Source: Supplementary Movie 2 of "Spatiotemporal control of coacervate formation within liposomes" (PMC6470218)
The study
The authors make cell-sized liposomes (about 10–15 µm) on a microfluidic chip and study coacervates, droplets formed by liquid-liquid phase separation, inside them. No living cells are filmed.

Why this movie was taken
The liposome holds the positively charged polymer poly-L-lysine (pLL), partly FITC-labelled (green), and apyrase, an enzyme that degrades ATP. The membrane (red) is DOPC with a rhodamine lipid and carries α-hemolysin pores that let small molecules through. ATP is supplied outside (25 mM in the Methods). The green body inside is a pLL/ATP coacervate. Single merged view, wide-field fluorescence. The printed clock runs from 0 to 295 min over 60 frames, about 5 min per frame. Scale bar 5 µm.

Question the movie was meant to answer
How does a pLL/ATP coacervate inside a porous liposome behave over hours when apyrase is present inside and ATP is outside?

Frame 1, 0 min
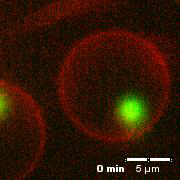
Each liposome works as a small, porous reaction vessel. Its DOPC membrane should keep in the long cationic poly-L-lysine (pLL) and the enzyme apyrase, while α-hemolysin pores let ATP and its breakdown products cross. ATP carries up to four negative charges, so it can bridge pLL chains and make them separate into a dense, polymer-rich coacervate. Apyrase works against this by cutting ATP to ADP and then AMP, which carry less charge and bind pLL more weakly. The droplet's fate should therefore depend on whether ATP entry or hydrolysis dominates, and the experiment follows that contest for about five hours.

At clock zero, ATP has evidently already entered and outpaced its degradation, because FITC-pLL is concentrated in one compact body about 3 µm across within a liposome of about 12 µm. The rest of the lumen is nearly dark, so most labelled pLL has probably been drawn into the droplet. A single rounded body would fit smaller droplets having fused, but that earlier step is not shown. The coacervate sits near the membrane without visibly deforming it; wide-field blur hides whether they touch. The rhodamine-labelled membrane is a continuous ring, and a neighbouring liposome also holds a pLL-rich body, so condensation is not unique to this vesicle.

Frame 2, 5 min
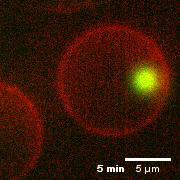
The coacervate is a mobile body inside the liposome. In five minutes it moves about 3 µm relative to the vesicle, now lying beside a different stretch of membrane. Brownian motion is probably enough: a 3 µm sphere in a watery lumen could diffuse that far in well under five minutes, although flow or settling could contribute and the path between frames is unseen. Such a move argues against stable anchoring to the DOPC membrane, despite pLL's positive charge.

The pLL-rich phase has not visibly shrunk, split or leaked into the lumen. In this study's bulk test, an apyrase solution without added ATP dissolves pLL/ATP coacervates within about four minutes, so ATP entry is probably offsetting the enzyme here. Rhodamine-channel signal overlaps the droplet more, but bleed-through, timing between channels or its new place by the membrane could cause this, so it does not show lipid uptake. In the neighbouring liposome, the pLL-rich body is no longer in view; it may have wandered out of the imaged part or dissolved.

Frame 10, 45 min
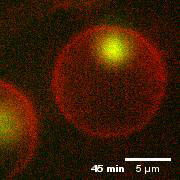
The pLL/ATP coacervate outlasts another 40 minutes with apyrase present. It stays a single compact body, and the lumen gains no clear FITC-pLL haze. Its signal looks somewhat broader at 15, 20 and 35 minutes, but total FITC signal hardly changes, so pLL is not being lost. ATP entering through the pores is therefore probably still offsetting hydrolysis, although apyrase activity itself is not visible here.

The droplet moves back and forth but ends about a quarter-turn around the vesicle, still roughly 3.5 µm from its centre. A 3 µm sphere diffusing freely in water should explore the whole lumen between frames. Weak, sliding attraction of pLL to the membrane, wall drag or a viscous lumen could explain the confinement.

The neighbouring liposome's pLL-rich body is back in view, having come and gone meanwhile. Wandering in and out of the imaged region fits better than repeated dissolution. The droplet's larger rhodamine-channel share could reflect bleed-through or overlap with nearby membrane as much as lipid uptake; FITC bleaching is unlikely with the total signal steady.

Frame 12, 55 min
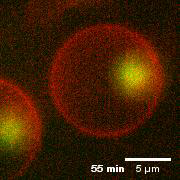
The coacervate keeps moving around the inside of its liposome while staying condensed. It shifts only about 1 µm in the first five minutes, then about 3 µm in the next five, ending roughly a fifth of a turn around the vesicle. Uneven steps suit diffusion, or a loose wall contact that slides, better than steady flow. Its projected distance from the centre falls slightly, to about 3 µm, which could mean movement inward or along the curved wall in depth.

The FITC-pLL body now looks dimmer and more diffuse: its peak falls by about a quarter while its total signal stays the same. That excludes appreciable bleaching or loss of pLL from the droplet, and the lumen shows no clear rise in free FITC-pLL. Defocus is likeliest; an early swelling as apyrase removes ATP would also conserve the total and cannot be excluded. The rhodamine-channel signal is displaced from the FITC signal, in different directions in the two liposomes; droplet movement between exposures could explain this, further weakening it as evidence of lipid uptake. The neighbour's coacervate also persists.

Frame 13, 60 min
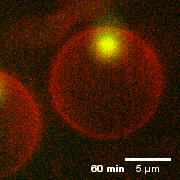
The coacervate is still intact after an hour, and its FITC-pLL signal is bright and compact again. This recovery within five minutes weakens the idea that apyrase was loosening the droplet at 55 minutes. Most likely the droplet had moved out of focus, since its total FITC signal hardly changes between the dim and bright views. Re-condensation on fresh ATP within five minutes is possible, but no rise and fall of free pLL in the lumen supports it.

The droplet moves about 4.5 µm, nearly a quarter-turn around the vesicle, and its projected distance from the centre grows from about 3 to just over 4 µm. Sliding along the curved wall, out of the focal plane and back, would explain both the distance and the brightness changes, though diffusion through the lumen could too. FITC signal beyond the membrane is probably blur, since the rhodamine-labelled ring shows no outward bulge. The neighbour's droplet has also moved, almost out of view.

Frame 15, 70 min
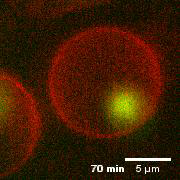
The pLL/ATP coacervate remains one condensed droplet at 70 minutes, so there is still no visible sign that apyrase is winning. Its FITC-pLL signal dims and spreads at 65 minutes, then partly recovers, without a clear rise of free pLL in the lumen.

It moves only about 1.3 µm relative to the vesicle in the first five minutes, then nearly 6 µm in the next five, more than a third of a turn around. Such uneven steps again suit diffusion with loose wall contact. The signal is sharpest when the droplet lies farthest from the vesicle's centre in projection (about 4 µm) and weakest when nearest (just under 3 µm), as also at 55 minutes. A droplet sliding along the curved wall, above or below the focal plane, would show this pattern, but a path through the lumen remains possible.

The rhodamine share falls again in both droplets, which argues against steady lipid uptake or progressive FITC bleaching.

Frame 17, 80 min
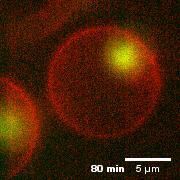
The pLL/ATP coacervate stays condensed at 80 minutes while travelling around the inside of its liposome. It covers nearly 3 µm in each five-minute interval, both times in the same sense, for a total of a little over a quarter-turn. Two matching steps can occur by chance in a random walk, so they do not establish flow or drift.

All three sampled positions lie 3.2 to 3.5 µm from the vesicle's centre in projection. That favours sliding around the curved wall over crossing the open lumen, though the path between samples is unseen. Settling alone would probably bring a dense droplet beneath the centre, so a weak attraction between pLL and the membrane is a reasonable guess.

FITC-pLL looks dimmer and broader at 75 minutes, then compact again, with no clear rise in the lumen; focus change still explains this better than dissolution. The rhodamine share rises again in the droplet, so this signal fluctuates rather than recording steady lipid uptake. The neighbour's droplet also persists and moves.

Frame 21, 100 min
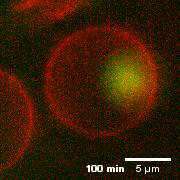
The coacervate lingers in one sector of its liposome for 15 minutes, then moves on, as a loosely held droplet would. Between 80 and 95 minutes it reverses direction around the vesicle at every sample, stepping only about 1 µm. It then shifts roughly 3 µm, a sixth of a turn, by 100 minutes. The reversals argue against steady circulation. A weak, intermittent attraction between pLL and the membrane could produce such pauses, but so could chance or a viscous lumen.

The FITC-pLL signal ends dimmer and broader as the droplet's projected distance from the vesicle's centre falls from about 3.3 to 2.8 µm, the pairing seen at 55 and 65 minutes. The lumen again gains no clear haze of free pLL, so movement along the curved wall out of focus remains likelier than apyrase-driven dissolution, though slight swelling would look similar.

The neighbour's droplet is at the edge of view at 85 minutes and absent from 90 onward; it has probably wandered off again, but dissolution cannot be excluded.

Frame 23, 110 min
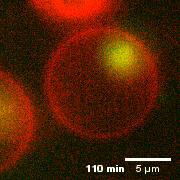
The pLL/ATP coacervate's FITC-pLL signal partly tightens by 105 and 110 minutes, though it remains broader and dimmer than in the first hour. Its more diffuse look at 100 minutes was therefore probably not the start of apyrase-driven dissolution. The recovery accompanies an increase in its projected distance from the vesicle's centre, from about 2.8 to 3.5 µm, which again fits a droplet sliding along the curved wall toward focus. Total FITC signal stays nearly constant throughout. Brief swelling and re-condensation remain possible, but free pLL shows no clear rise and fall in the lumen.

The droplet barely moves for five minutes, then travels roughly 2.2 µm, about a ninth of a turn, another uneven step that suits loose wall contact.

The neighbour's pLL-rich signal returns at the edge of view by 105 minutes and is stronger at 110, making wandering likelier than dissolution. A very bright, rhodamine-rich body, perhaps another liposome or a lipid aggregate, now lies beside the vesicle; its glare may inflate nearby rhodamine signal, so lipid uptake by the coacervate remains unproven.

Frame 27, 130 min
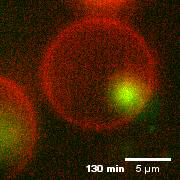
The pLL/ATP coacervate is still condensed after more than two hours, so ATP entry is probably still compensating for apyrase. It moves about 0.8 µm in the first five minutes, backs up by 1.9 µm, then takes two steps of roughly 3 µm the other way, sweeping nearly 30% of a turn around the vesicle in the last ten minutes. Pause, reversal and run again suit diffusion with loose wall contact.

FITC-pLL is compact and bright at 115 and 130 minutes, when the droplet lies 3.9 to 4 µm from the vesicle's centre in projection, and most diffuse at 120, when it is 2.8 µm away. If the droplet hugs the wall, that shift would take its centre from about 2 to 3.5 µm off the vesicle's equator, enough to blur it. The peak nearly halves between 115 and 120 minutes while total FITC signal does not fall, and the lumen gains no clear haze, so a cycle of dissolution is unlikely.

The rhodamine share drops again by 130 minutes, against steady lipid uptake. Faint FITC signal outside the nearby membrane is too weak to show leakage.

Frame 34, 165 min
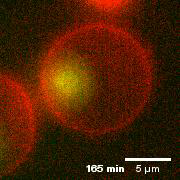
The pLL/ATP coacervate remains one body at 165 minutes, but it has looked dimmer and broader in every image since 140, longer than earlier dim spells. This may be real swelling: as apyrase lowers ATP, fewer bridges between pLL chains would let in water. The droplet could equally have stayed above or below focus, as its centre now projects only 2.9 to 3.3 µm from the vesicle's centre, down from 4 µm. Position alone cannot separate the two, since a swollen droplet would also be kept farther from the wall. Total FITC signal does not fall, and the lumen still shows no clear haze of free pLL, so pLL is not visibly leaving the droplet.

The droplet turns back twice: it works back about a quarter-turn between 135 and 150 minutes, returns by 155, moves only about 0.2 µm between 155 and 160, then 4.7 µm by 165, just over a quarter-turn. It is therefore still mobile and not permanently anchored. The neighbour's pLL-rich signal fades out of view and returns dimly, so wandering remains likely there.

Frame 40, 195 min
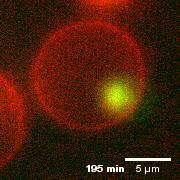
The pLL/ATP coacervate is still intact after more than three hours, and its FITC-pLL signal tightens at 170 and 185 minutes and is fully compact and bright at 195. These recoveries weaken the case that the long dim spell was swelling from ATP loss. The signal is broadest at 180, when the droplet projects about 2.7 µm from the vesicle's centre, and sharper at 3.6 to 3.9 µm, so sliding along the curved wall out of focus explains it better. ATP supply is probably still compensating for apyrase.

The droplet creeps by about 1 µm per interval until 180 minutes, then takes two steps of over 3 µm. It travels over 40% of a turn in one sense before backing up 1.6 µm, so it diffuses or slides rather than circulating steadily.

Faint FITC signal beyond the membrane follows the droplet around, suggesting an optical halo rather than pLL leakage. The neighbour's droplet comes strongly into view at 175 minutes and then disappears, probably by wandering.

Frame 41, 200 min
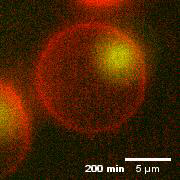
The pLL/ATP coacervate survives past 200 minutes and still roams. It moves about 4.4 µm relative to its liposome in five minutes, roughly a fifth of a turn around the wall, so any attraction to the membrane remains loose.

Its FITC-pLL signal becomes dimmer and broader as its projected distance from the vesicle's centre falls from about 3.9 to 3.6 µm. That is a smaller inward shift than in most earlier dim spells, but the dimming is also milder, so movement along the curved wall away from focus can still explain it. Slight swelling as apyrase lowers ATP would look similar, but total FITC signal does not fall and the lumen gains no clear haze of free pLL, so dissolution is not evident.

The neighbour's pLL-rich signal returns, also broad, as that liposome shifts farther into view, which again favours wandering over dissolution. The droplet's larger rhodamine share has reversed before, so it does not show lipid uptake.

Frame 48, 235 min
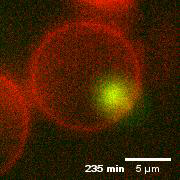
The pLL/ATP coacervate is still condensed after almost four hours, so ATP supply is probably keeping up with apyrase. Its FITC-pLL signal tightens by 210 minutes, spreads and dims at 225 and 230, then is bright and compact again at 235, with total signal roughly steady and no clear haze of free pLL in the lumen. That recovery makes steady swelling from ATP loss unlikely. The droplet projects about 3.9 µm from the vesicle's centre when sharpest and about 3 µm when broadest, as expected if it slides along the curved wall through focus.

The droplet swings about a quarter-turn one way around the wall until 215 minutes, then moves back nearly a third of a turn, about 6 µm, by 220. It reverses again in two steps of 1 to 1.5 µm, then jumps about 5 µm, over a quarter-turn, by 235. Such reversals suit diffusion with loose wall contact rather than circulation.

The neighbour's pLL-rich signal is distinct at 205 minutes, then fades from the visible part of its liposome by 225. Wandering remains likeliest given earlier returns, but dissolution cannot be excluded.

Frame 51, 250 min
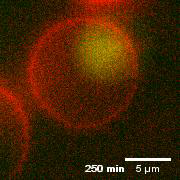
The pLL/ATP coacervate persists past four hours and keeps shifting along the inside of its liposome, so ATP supply is probably still offsetting apyrase. It moves about 2.3 µm in the first five minutes, backs up by about 1 µm, then travels roughly 3.5 µm, ending nearly a quarter-turn from its start. This step and reversal again suit diffusion with loose wall contact.

FITC-pLL dims and spreads at 240 minutes, partly tightens at 245, then is about as broad at 250 as at 240. The droplet's projected distance from the vesicle's centre goes from about 3.9 to 2.9, 3.4 and 3.1 µm, so it is closest to the centre in the two broad views and sliding along the curved wall out of focus remains the simplest reading. Real swelling would need more than a threefold volume change between 235 and 240 minutes, and the total FITC signal is unchanged. The lumen gains no clear haze of free pLL.

The rhodamine share rises again, but the nearby rhodamine-rich body and weaker FITC signal make lipid uptake unproven. The neighbour's droplet stays out of view, its fate unknown.

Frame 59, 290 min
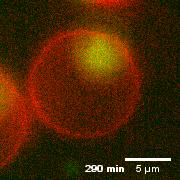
The pLL/ATP coacervate is still condensed after nearly five hours, so ATP entering through the pores is probably still compensating for apyrase. Its FITC-pLL signal stays broad and dim from 250 to 275 minutes, the broadest spell so far, then tightens strongly by 285, though not quite to the sharpest views near 130 and 195. The recovery argues that the broad spell was not progressive swelling. The droplet mostly projects about 3 µm from the vesicle's centre during that spell, 3.9 µm at 285 and 3.4 µm at 290, when the signal is intermediate, as expected if it slides along the curved wall through focus. Free pLL shows no clear rise in the lumen.

The droplet moves about 3 µm around the wall between 255 and 265 minutes, shifts little until 270, then jumps back nearly 5 µm, over a quarter-turn, by 275, so it remains only loosely held.

The neighbour's pLL-rich signal reappears at the edge of view at 275 and 290 minutes, favouring wandering over dissolution. A compact FITC-positive spot at 265 lies inside the rim of another passing liposome, so it is probably that vesicle's own coacervate; a fainter speck at 290 has no visible membrane and its origin is unseen.

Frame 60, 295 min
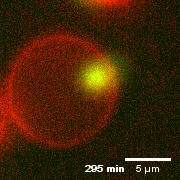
The pLL/ATP coacervate ends the experiment as a single condensed droplet, with bright, compact FITC-pLL and no clear haze of free pLL in the lumen. It slides about 2.8 µm relative to its liposome, a ninth of a turn around the wall, and its projected distance from the centre grows from 3.4 to 4.2 µm. Its sharper signal at that distance again fits movement toward focus better than rapid re-condensation. Even so, the signal is somewhat broader than at the start (about 2.9 against 2.4 µm at half height), which slow focal drift or slight swelling could both cause.

The liposome itself shifts about 2.7 µm and remains a rounded vesicle of roughly 12 µm, so the pores have not visibly compromised it. Its neighbour moves largely out of view, leaving that droplet's fate unknown.

After 295 minutes, the simplest reading is a maintained balance: external ATP replaces what apyrase cuts while ADP and AMP can leave through α-hemolysin pores. Persistence alone does not prove ongoing turnover, however, because apyrase could have lost activity and the movie measures neither hydrolysis nor ATP.

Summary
The liposome works as a porous reactor: its membrane should retain poly-L-lysine (pLL) and apyrase, while α-hemolysin pores pass ATP and its breakdown products. ATP bridges the cationic pLL into a coacervate, whereas hydrolysis should weaken it. At 0 min pLL is already condensed into one droplet, so its formation is not shown. The droplet persists in every frame to 295 min, without visible division, a second droplet or a clear haze of free FITC-pLL. It moves around the vesicle in pauses, reversals and steps of up to about 6 µm per interval, as expected of slow diffusion with loose wall contact. Its signal broadens and dims repeatedly (for example about 120, 140–165, 180, 225–230, 240 and 250–275 min) but recovers, and its total FITC signal does not fall when the peak nearly halves. The liposome stays rounded at roughly 12 µm.

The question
Largely answered for one vesicle: the coacervate remains condensed and mobile for all 295 min. In this study's bulk test, apyrase without added ATP dissolves pLL/ATP coacervates in about four minutes, so survival for five hours suggests that external ATP replaces what apyrase destroys. The movie measures neither ATP nor hydrolysis; inactive apyrase, excess ATP or slow hydrolysis would look the same. Proof would need matching liposomes without apyrase, without pores, and with external ATP removed midway. The sharpest views widen slightly, from about 2.4 µm at half height early on to 2.9 µm late; focal drift or slight swelling could cause this, so a constant size is not shown. The neighbour's droplet repeatedly leaves view.

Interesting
The droplet avoids the vesicle's middle: all 60 positions project 2.7–4.2 µm from the centre, whereas a droplet using the whole lumen should project closer in about half the time. It also spends 85% of frames in the half facing away from the neighbour, and keeps some memory of its position for about 8 min, so "diffuses freely" is too simple. Weak pLL–membrane attraction is plausible (moderate confidence): pLL/ATP coacervates wet vesicles containing negatively charged lipid (PMC12757988), and opposite charge sets the strength of such contacts (PMC9354246), so neutral DOPC should hold loosely. Settling or a viscous lumen could contribute. Confocal tracking in 3D while varying salt or lipid charge would test it.

The rhodamine share in the droplet depends on where it lies around the vesicle and does not rise steadily with time; at 155–160 min, back near its starting sector, it is almost as low as at 0. Overlap with nearby membrane light or channel misalignment explains this better than progressive lipid uptake (moderate confidence). Single-dye controls would settle it.

The broad, dim spells mostly coincide with a smaller projected distance from the centre, more tightly in the later hours. Constant total signal excludes bleaching or loss of pLL as their cause, and swelling would need more than a threefold volume change within five minutes (235–240 min). Movement out of focus is likeliest (fairly high confidence): the study's polyU/spermine droplet, which contains no ATP/apyrase contest, blurs and sharpens in the same way. Confocal stacks measuring droplet volume would confirm it.

